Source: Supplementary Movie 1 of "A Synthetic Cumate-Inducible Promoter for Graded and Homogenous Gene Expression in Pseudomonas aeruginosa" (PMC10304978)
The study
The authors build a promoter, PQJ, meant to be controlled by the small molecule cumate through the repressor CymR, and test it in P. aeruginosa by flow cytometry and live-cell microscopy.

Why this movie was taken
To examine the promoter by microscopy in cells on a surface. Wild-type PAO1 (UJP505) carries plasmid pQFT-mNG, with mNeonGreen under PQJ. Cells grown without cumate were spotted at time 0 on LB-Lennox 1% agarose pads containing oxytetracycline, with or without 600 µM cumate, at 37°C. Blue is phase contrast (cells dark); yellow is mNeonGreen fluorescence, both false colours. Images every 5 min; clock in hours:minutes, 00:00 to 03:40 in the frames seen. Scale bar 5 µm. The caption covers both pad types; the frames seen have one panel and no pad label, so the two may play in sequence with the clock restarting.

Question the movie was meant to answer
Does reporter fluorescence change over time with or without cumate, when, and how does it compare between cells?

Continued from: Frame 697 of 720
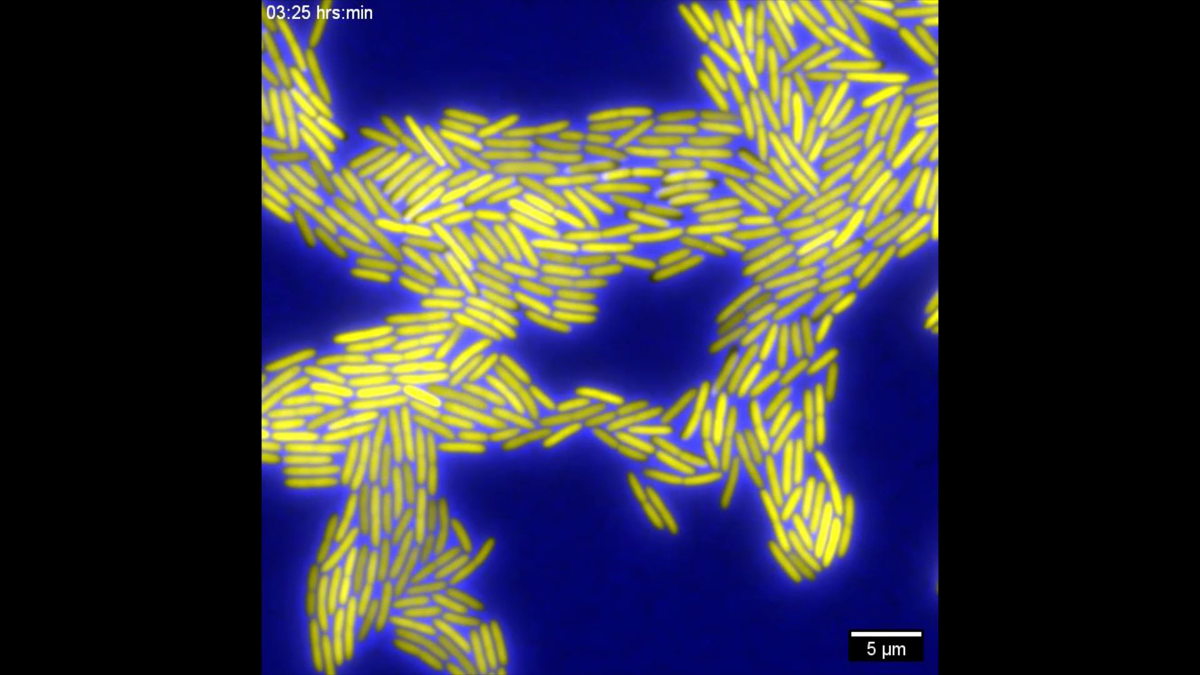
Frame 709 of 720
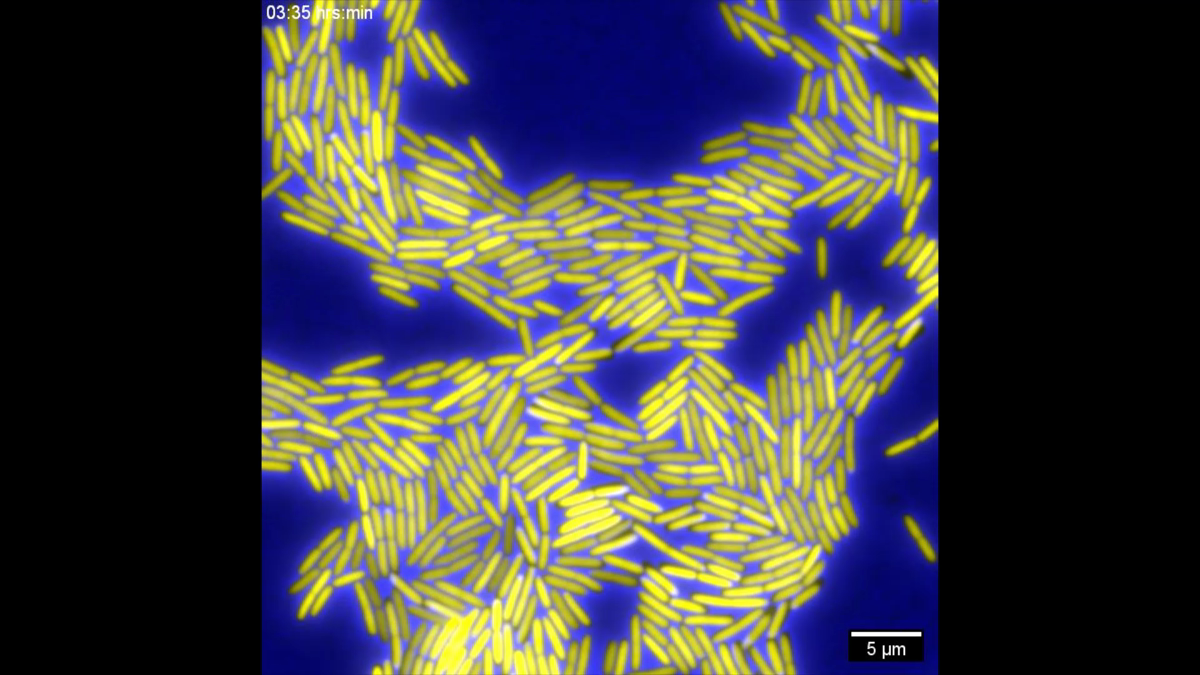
The induced cells now spread as a fast, mixing collective while PQJ stays on. At 03:30 single rods and pole-to-pole chains cross pad that was bare at 03:25, and by 03:35 a dense mat of small aligned rafts fills most of it. Cell number there more than doubles in ten minutes, so cells are probably arriving by twitching from beyond the field as well as dividing. The induced population thus reaches the control's dispersing behaviour, only later, and large bare areas remain where the control was nearly confluent.

Every cell, newcomers included, contains mNeonGreen, so induction extends beyond the founding lineages. Levels still differ: at 03:30 one flat rod far outshines the cell touching it, and at 03:35 several bright rods travel as a raft, perhaps relatives sharing inherited protein or plasmid content. The blurred, brightest patch at the lower edge is probably renewed overlap. Elsewhere brightness is steady, consistent with synthesis balancing dilution.

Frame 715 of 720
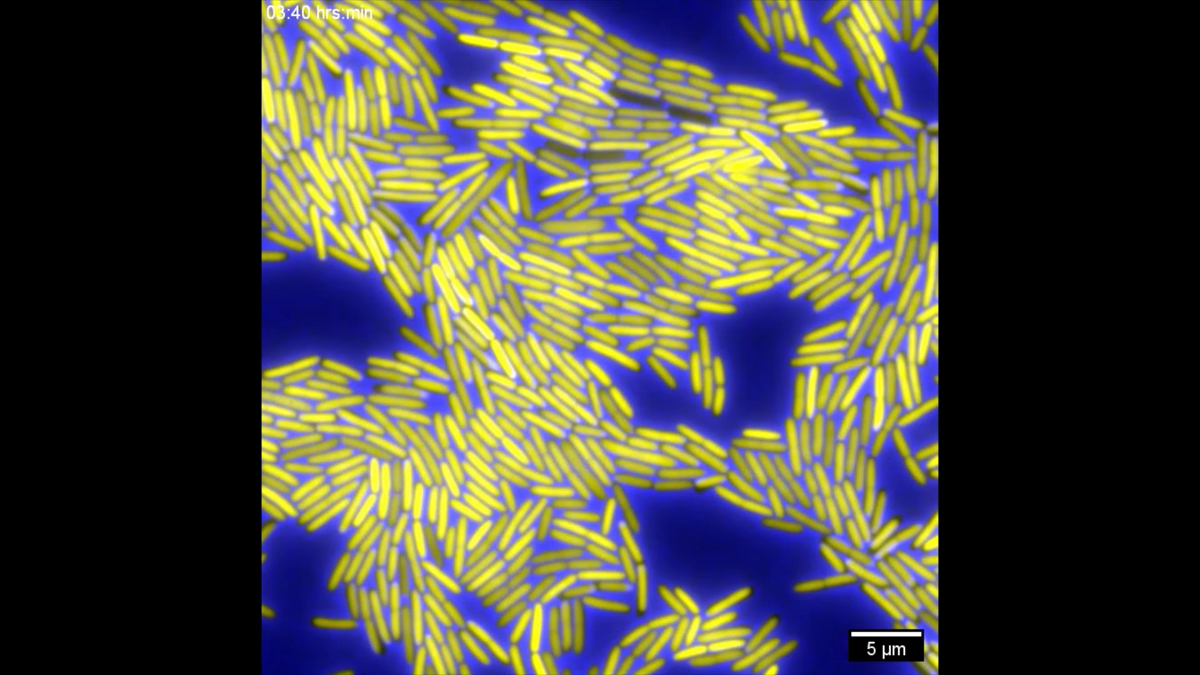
The induced cells keep pouring across the pad with PQJ on in nearly all of them, but clear low expressers now appear. A broad, aligned band of rods has filled most of the large gap above the middle within five minutes, far faster than division allows, while new gaps open elsewhere, so twitching is still remodelling the network. The bright patch at the lower edge is gone and a blurred one appears in the new band, so overlap probably remains local and brief.

Within that band, two end-to-end files of rods show only about 40 to 60% of the brightness of the neighbours touching them, and part of even that is the neighbours' glow, so their own mNeonGreen may be very low. They lack obvious pale twins, so movement between exposures is an unlikely cause. Each file may be sisters that recently lost the plasmid and are diluting what they inherited. The authors read non-fluorescent PA14 cells in the companion movie as having lost it, since these stop growing in tetracycline. Low copy number, a damaged reporter or persistent CymR repression would look the same here. This qualifies my claim that every newcomer is induced.

Overall, cumate switches on PQJ within about 20 minutes in all founders visible here, with moderate variation and rare dim cells, whereas the control stays dark to 03:40.

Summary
CymR should hold PQJ shut until cumate binds it, after which mNeonGreen is made, matures and is shared among daughters. Without cumate, PAO1 cells doubled about every 35 minutes at first, began streaming out of their colonies near 01:45, dispersed by 02:50, and formed a confluent layer with local stacking by 03:40. They stayed dark throughout. With 0.6 mM cumate, founders began with only a trace of signal and grew at a similar rate. mNeonGreen was faint at 00:10, clear in most cells by 00:20 and bright in all by 01:05. It then rose more slowly, partly through glow from crowded neighbours, and changed little in flat cells after about 02:30, probably because dilution balanced synthesis. These cells stayed in compact colonies longer. A second layer grew in one colony from about 02:05 and was gone by 03:20, as cells spread faster, probably by twitching on type IV pili, which are not visible. By 03:40 a mixing network covered most of the pad, nearly all of it expressing.

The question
The movie answers the question clearly in kind, partly in amount. Without cumate, no cell showed mNeonGreen from 00:00 (frame 91) through 03:05 (frame 313) to 03:40 (frame 355). With cumate, cells went from a trace at 00:00 (frame 451) to visible within 10–20 minutes and bright in all by 01:05 (frame 529), rising further by 02:05 (frame 601). Lineages differed in onset, about 1.6-fold at 00:30, and largely converged by 01:05; later, output varied moderately, with a few very dim cells at 03:40 (frame 715). Fold induction and low leak cannot be measured: display settings may differ, overlap and neighbouring glow add signal, and one field per condition was seen.

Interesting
1. Two end-to-end files of very dim rods lie among bright neighbours at 03:40. They may be sisters that lost the plasmid, as the authors propose for non-growing dark PA14 cells in the companion movie, or that share low copy number, a damaged reporter or persistent repression. I am fairly confident they are low expressers, but unsure why. A constitutive second reporter on the plasmid, lineage tracking, and sorting and sequencing dim cells would separate these causes.

2. Induced colonies dispersed more than an hour later than controls although both grew at similar rates, so slow growth is not the reason. Cumate, mNeonGreen expression, or differences in pad wetness or starting density could delay twitching. The delay is clear here, its cause is not. Replicate pads with plasmid-free cells with and without cumate, plus a pilA mutant, would test this.

3. A second layer formed beside open pad, then vanished as its colony spread. Growth pressure may lift cells, and movement may let them drop back. I am confident about the overlap, moderately about the mechanism. Three-dimensional imaging of wild-type and non-twitching cells could test it: without pili, the stack should persist.

